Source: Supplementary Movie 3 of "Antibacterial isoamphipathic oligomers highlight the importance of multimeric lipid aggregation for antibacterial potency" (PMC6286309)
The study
The authors compare two synthetic antibacterial oligomers (oligothioetheramides), "Meta" and "Para", which have the same length, charge and hydrophobicity but differ in how a central benzyl group is connected. They ask how each interacts with membranes, using among other methods a supported lipid bilayer whose lipid composition imitates that of Staphylococcus aureus. There are no cells in the film.

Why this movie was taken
It is a control for the fluorescent label. Most bilayers in the study carry the lipid dye octadecyl rhodamine (R18); this one carries Texas Red DHPE instead. Brightness reports labelled lipid; the oligomer itself is not labelled. 5 µM Para is placed onto the bilayer, which lies on poly-lysine-coated glass. Single panel, greyscale time-lapse fluorescence microscopy, 20x objective, room temperature. The methods say scratches were made in the bilayer to help find focus. The clock at upper left gives time of oligomer exposure (min:s); the first frame has no clock and the last reads 05:41. Frame interval not stated. Scale bar 100 µm.

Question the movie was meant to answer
What, if anything, happens to the labelled bilayer during exposure to Para, and does it depend on which lipid dye is used?

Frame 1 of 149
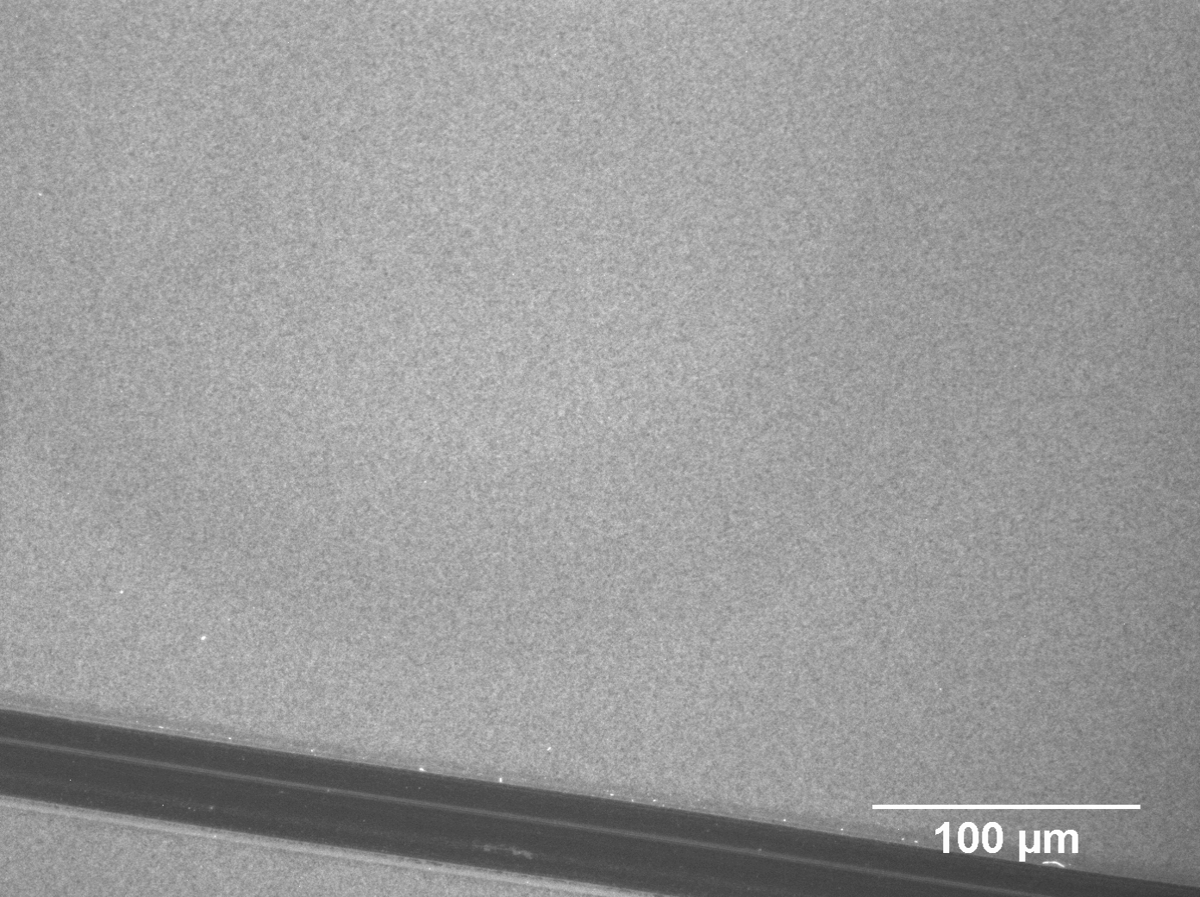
The system is a cell-free model of the bacterial plasma membrane: a lipid bilayer about two molecules thick, spread on poly-lysine-coated glass. Membranes of *S. aureus* are rich in anionic lipids such as phosphatidylglycerol and cardiolipin, which would hold this mimic to the cationic polylysine and also attract a cationic antibacterial oligomer. Para should therefore bind the headgroups and may then insert its hydrophobic groups, so the test is whether the sheet stays intact, thins, reorganises or loses lipid. Texas Red DHPE carries its dye on the headgroup and is net negative, whereas R18 is a positively charged rhodamine on a single alkyl chain. A response shared by both would be hard to blame on one dye's chemistry.

For now the bilayer is continuous and at rest. Labelled lipid covers the glass at micrometre resolution, with only a fine mottle that could be camera noise or slight unevenness, and no large holes, domains or tubules. The scratch, roughly 30 µm wide, has removed most of the lipid, leaving a thin labelled strip along it. Its sharp edges suggest that the lipid is not spreading freely into the gap, probably because polylysine pins it. The few bright specks are probably unfused vesicles or lipid scraps. No clock is shown, so this is presumably the baseline.

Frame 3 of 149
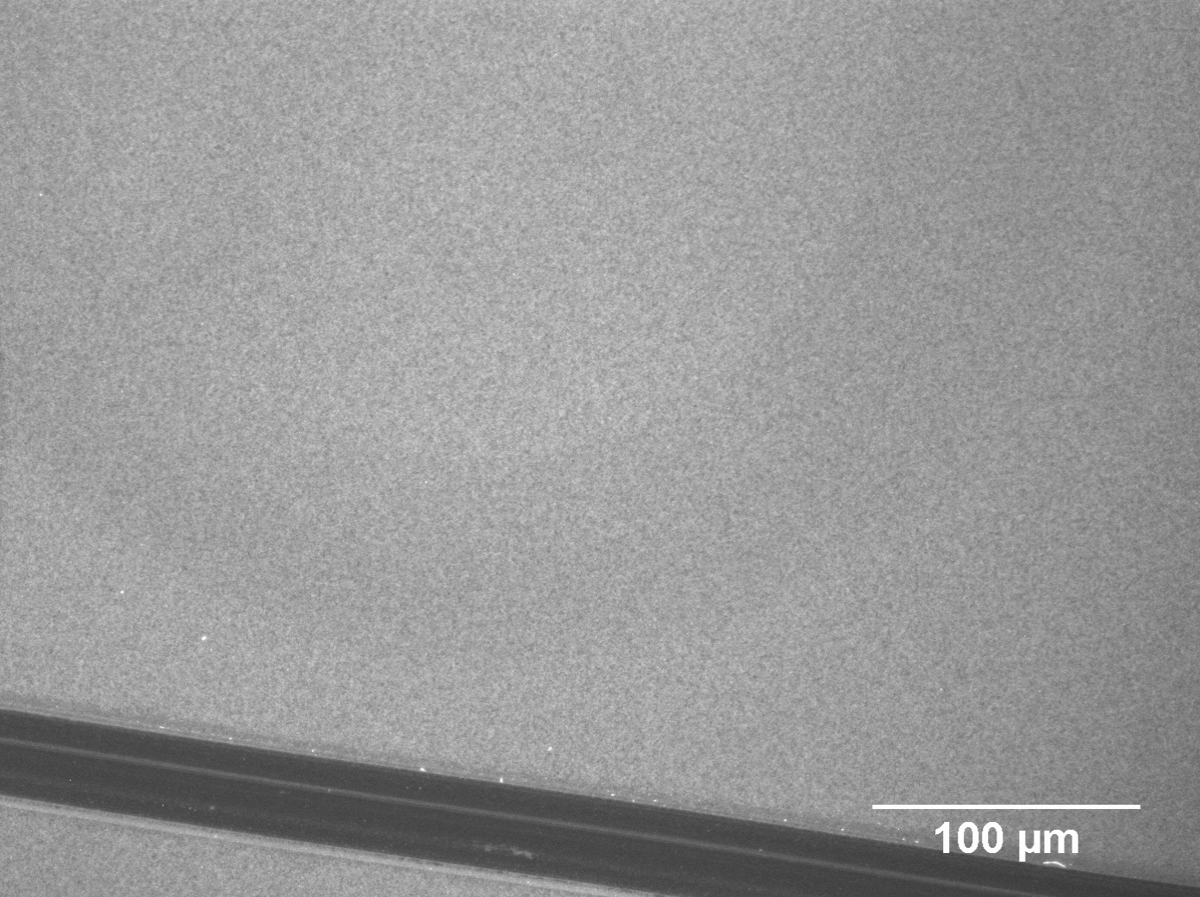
The bilayer has not visibly changed. The labelled lipid stays continuous, with no new holes, bright aggregates or tubules, and its broad brightness differs by no more than the variation between neighbouring frames. The scratch edges and the thin strip of lipid within the gap hold their positions, so the sheet is neither spreading into the bare glass nor pulling back from it over this short interval. The bright specks also stay put, as expected of vesicles or scraps stuck to the membrane or glass rather than drifting in solution.

This stillness does not mean that the lipids are immobile. Individual lipids in a fluid bilayer can exchange places constantly, but an evenly labelled sheet would look the same throughout. There is still no clock, so these frames probably precede Para exposure and give a stable reference. They cannot yet show whether Para acts on the membrane.

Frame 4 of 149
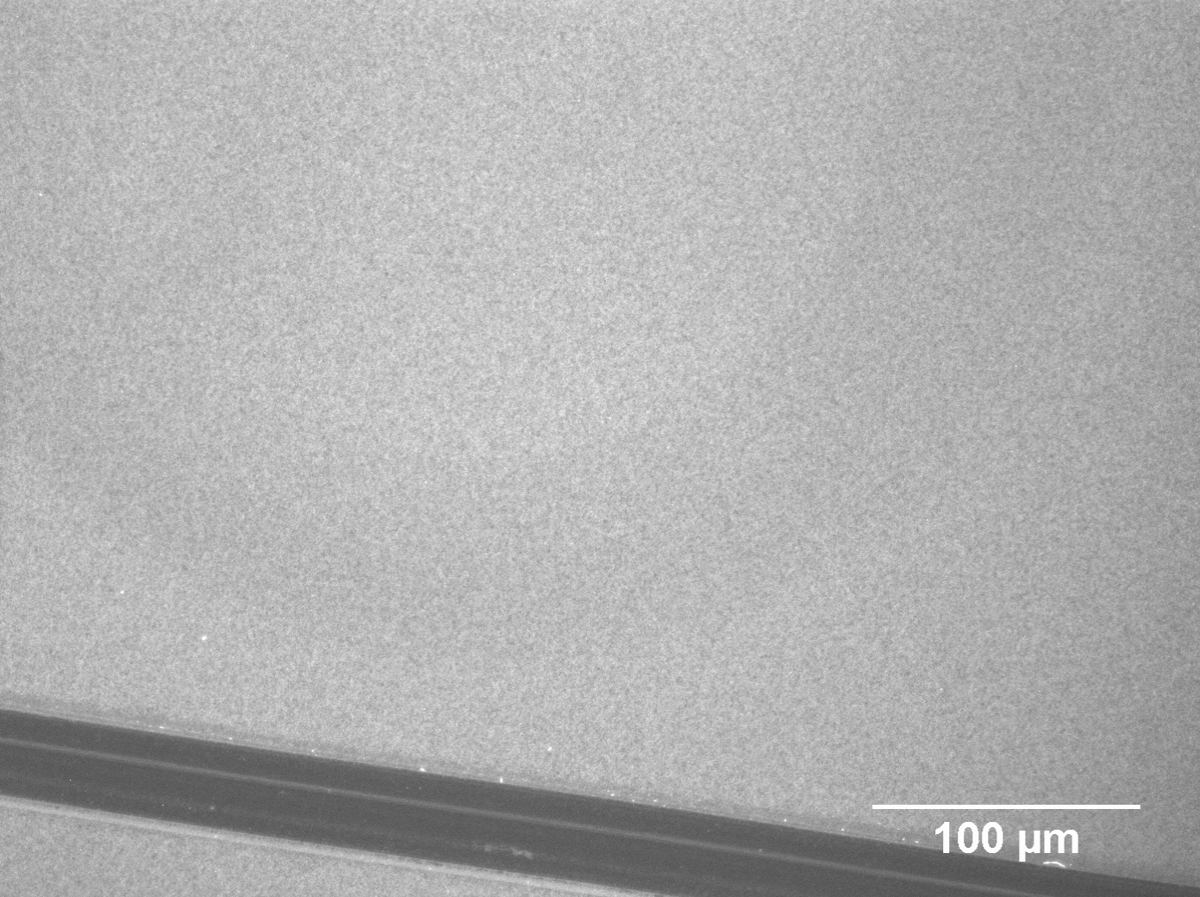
The bilayer shows no structural response. The labelled sheet is still continuous, and the scratch edges, the lipid strip inside the gap and the attached specks are all where they were, so lipid has neither spread, retracted nor gathered into aggregates.

The whole field is brighter, but membrane, strip and the mostly lipid-free gap all gain nearly the same amount. Fresh lipid arriving, Texas Red relieved of self-quenching, or a stronger lamp should brighten the membrane more than the bare gap. An equal gain fits an even background added over everything, probably stray light while the sample is being handled, although the display scale is unknown. It therefore says nothing about the lipid. There is still no exposure clock, so nothing here can be credited to Para. In later frames, changes in the sheet's shape or texture, or in its brightness relative to the gap, will be safer evidence of membrane action than overall brightness.

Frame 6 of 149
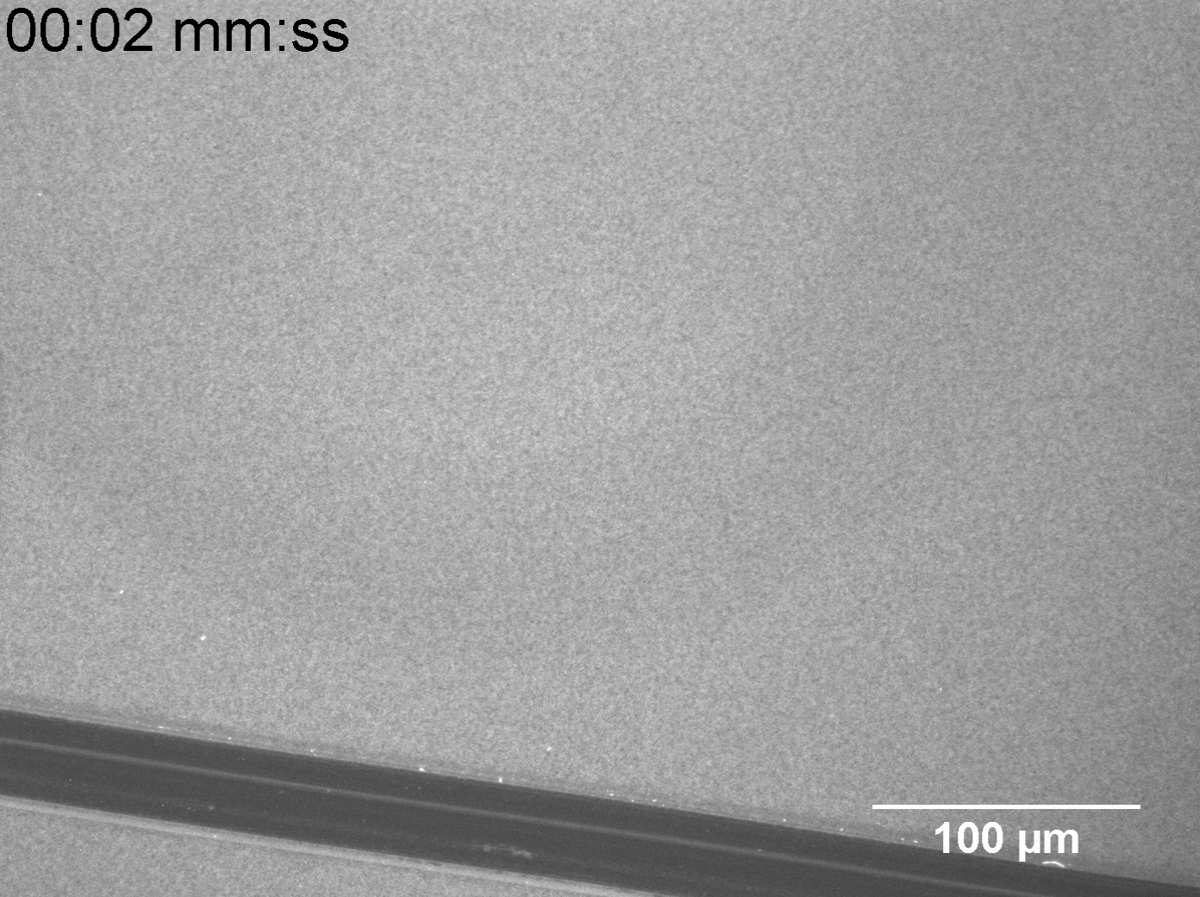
Para exposure has now begun, but two seconds in, the bilayer shows no visible structural response. The clock starts in this interval, supporting the earlier reading that the first four frames were baseline. The labelled sheet is still continuous, without new holes, aggregates or tubules. The scratch edges, lipid strip and attached specks keep their places, so adding the solution has not peeled or shifted the membrane.

The membrane looks dimmer, but the mostly lipid-free gap loses a similar amount, so the even background light seen before has largely gone; lipid loss or quenching of Texas Red would not dim the gap as much as the sheet.

This early quiet does not show that Para is inactive. A small oligomer diffuses only tens of micrometres in two seconds, so unless mixing carried it down, little may have reached the surface. Para may also already be binding anionic headgroups, because it is unlabelled and binding alone need not change the sheet's shape at this resolution.

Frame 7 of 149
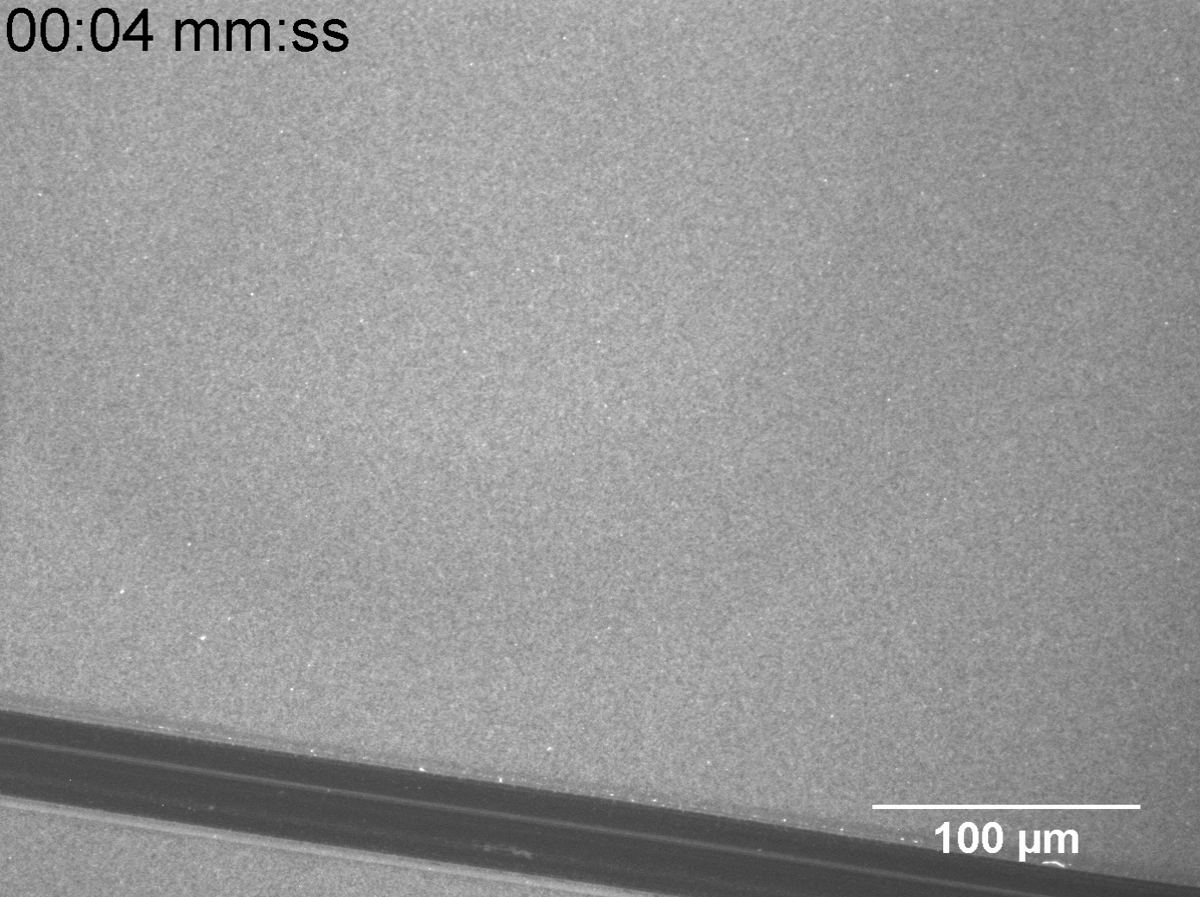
The bilayer begins to respond within about four seconds of exposure: labelled lipid now appears in many small bright points scattered across the sheet, where two seconds earlier there were only a few. The older specks are still in place and similarly sharp, so refocusing is an unlikely cause. The gap, which has little lipid, gains no obvious new points. This favours formation from the membrane itself, although lipid particles carried in with the solution and sticking preferentially to the bilayer remain possible.

Para is probably binding anionic lipids in the exposed leaflet and inserting its hydrophobic groups. The added area would strain a sheet held to polylysine, and small buds or folds could relieve that strain by stacking extra labelled lipid in one spot. Para could instead be clustering the anionic Texas Red DHPE within a flat membrane. The points are too small to tell these apart. The sheet between them is continuous and the scratch edges have not moved, so there is no visible large-scale lipid loss.

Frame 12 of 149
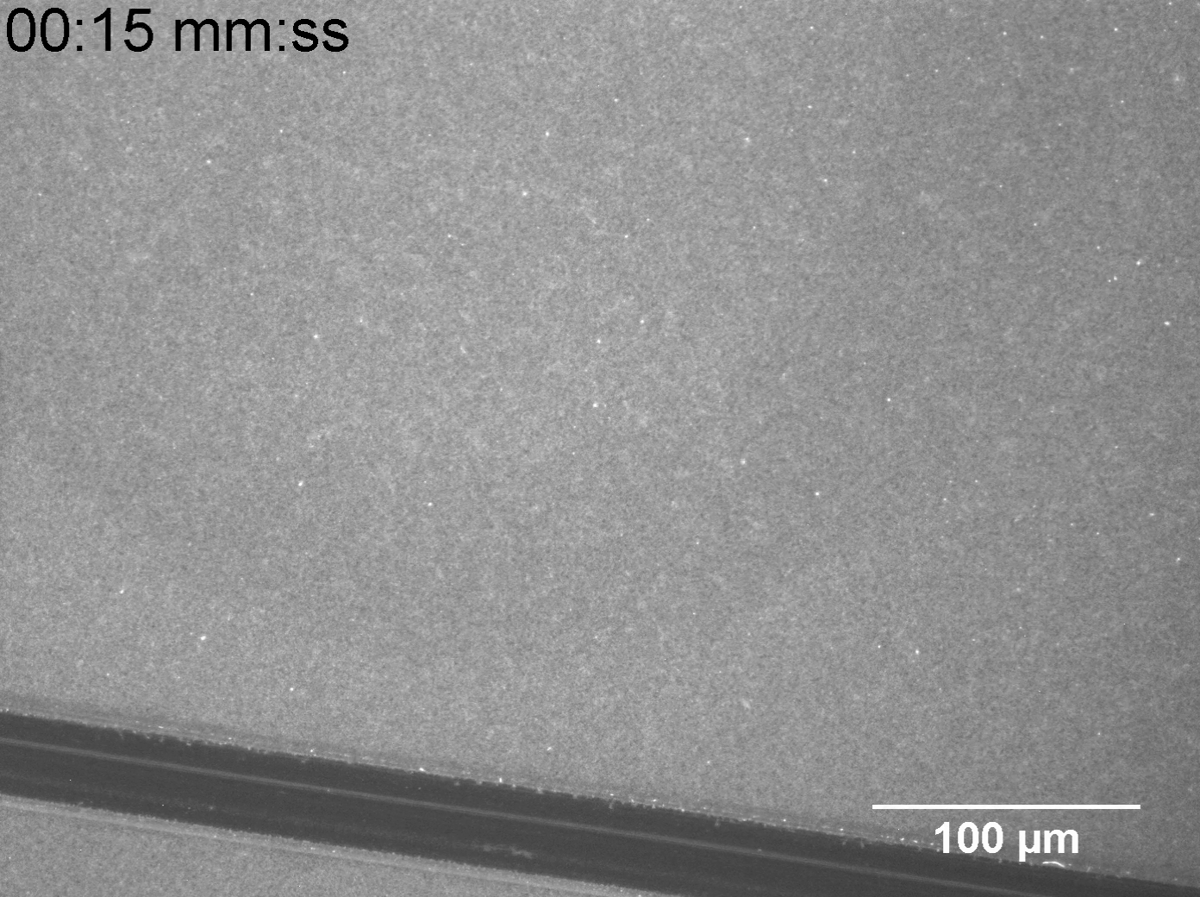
The membrane is now remodelling at its free edge: between about 8 and 15 s, the upper margin of the scratch changes from a nearly smooth line to a row of tiny labelled beads and stubs reaching a few micrometres at most into the gap. The opposite margin shows no clear fringe. Because these projections grow from the sheet itself, they are better evidence of membrane action than the isolated points. They fit Para inserting into the exposed leaflet and creating excess area, which escapes most easily where the bilayer has no neighbour to push against. Para lowering the cost of curving the membrane, or loosening its grip on polylysine, could also contribute.

Within the sheet, more bright points appear and the label becomes faintly patchier. Some points arrive abruptly and then stay fixed, so sudden local budding and lipid particles landing from solution both remain possible. The sheet has no visible holes, and the scratch has not widened, so large-scale lipid removal is not evident.

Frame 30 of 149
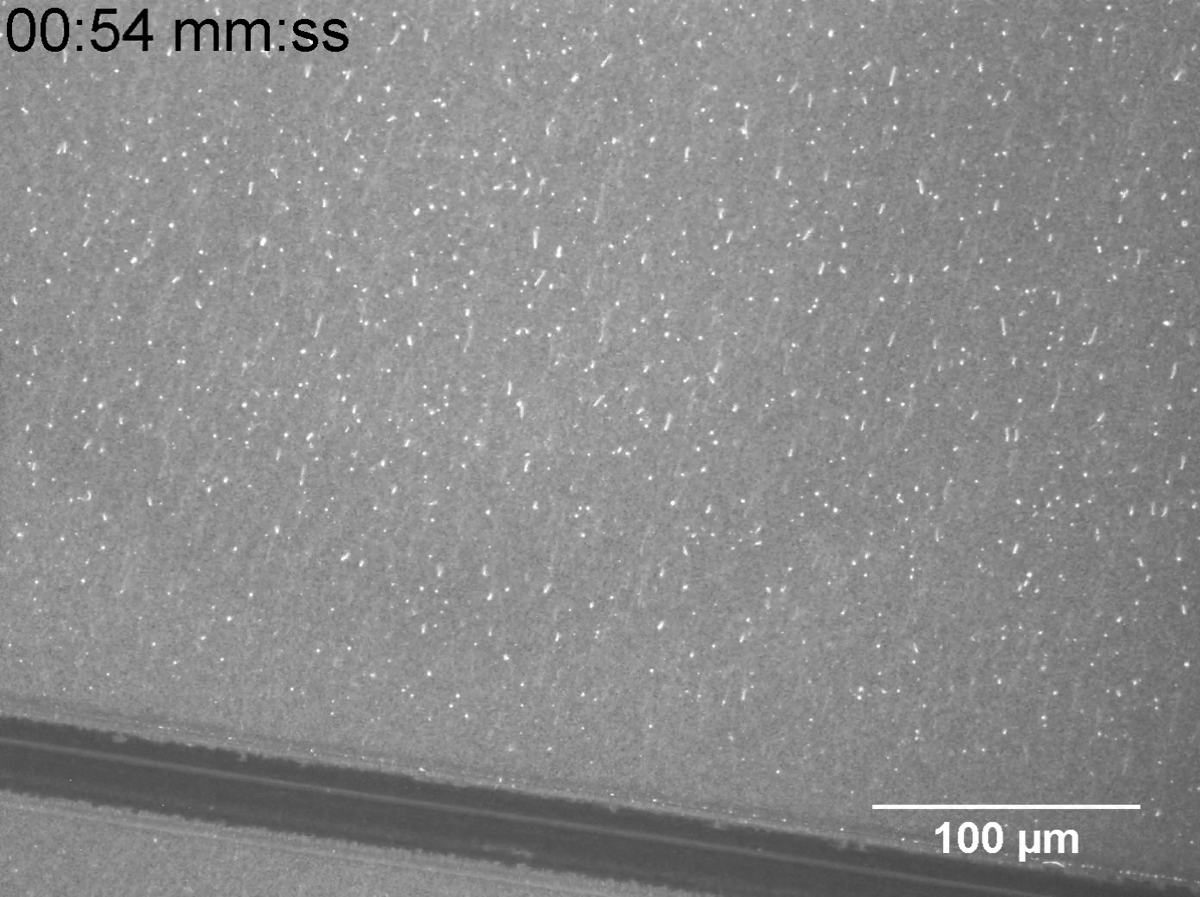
The bilayer is now pushing out lipid across its whole surface, probably as buds and short tubules. Between 15 and about 41 s, scattered points of labelled lipid multiply into hundreds, and many lengthen into rods several micrometres long; new ones then appear more slowly. Rods growing from fixed spots weaken the earlier alternatives of landing particles or flat dye clusters. Most rods and faint streaks share one rough direction, which fits flexible tubules anchored at one end and combed by gentle flow in the solution. Points could be shorter buds or tubules seen end-on.

Para inserting into the exposed leaflet would expand it relative to the leaflet facing the glass, favouring outward curvature. The free edges relieve the same excess area sideways: both scratch margins are now lobed and creep slightly into the gap. The sheet between structures remains continuous, with no visible holes, so Para is reshaping the membrane without obvious large-scale lipid loss so far.

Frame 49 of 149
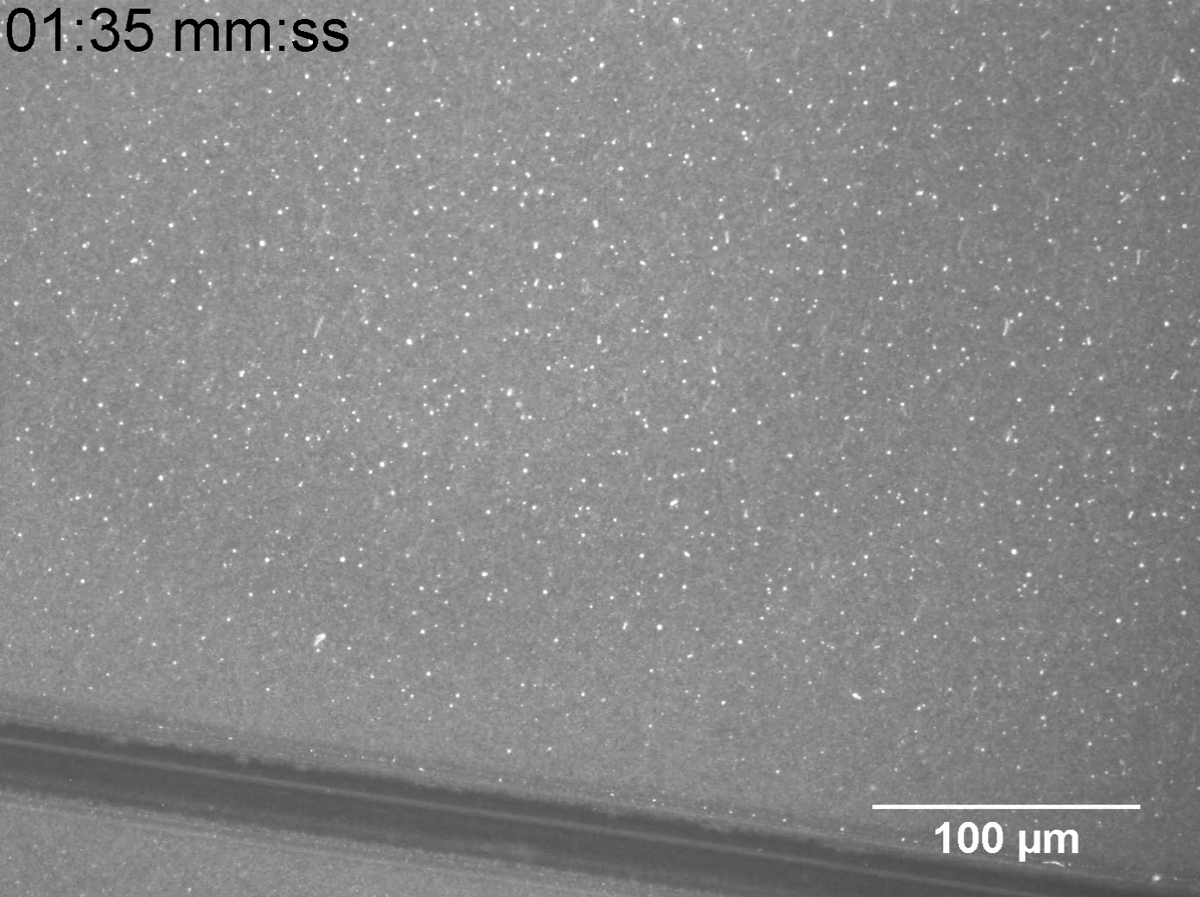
The membrane protrusions are now changing shape: most rods of labelled lipid shorten into compact points, and the faint aligned streaks fade. This happens gradually, largely between about 1:00 and 1:22, while many points keep their positions. The tubules have therefore probably retracted or collapsed into rounded buds that remain on the sheet, rather than mostly breaking away. Para redistributing between the two leaflets could relax the asymmetry that favoured long tubules, and line tension or a cheaper rounded shape could finish the collapse. Alternatively, the flow may have died down, letting flexible tubules coil or stand upright and look like points.

One larger lipid clump comes from solution: it is a blur at 1:22, sharp at 1:29, then shifts slightly near the scratch. Landing debris thus does occur, but it looks different from the fixed buds. The sheet stays continuous without visible holes. Its free edges are still spreading: one lobed margin advances about another micrometre into the gap and the other about half that. The gap also brightens, but so does the strip within it, so haze from lipid in solution may contribute along with lipid reaching the glass.

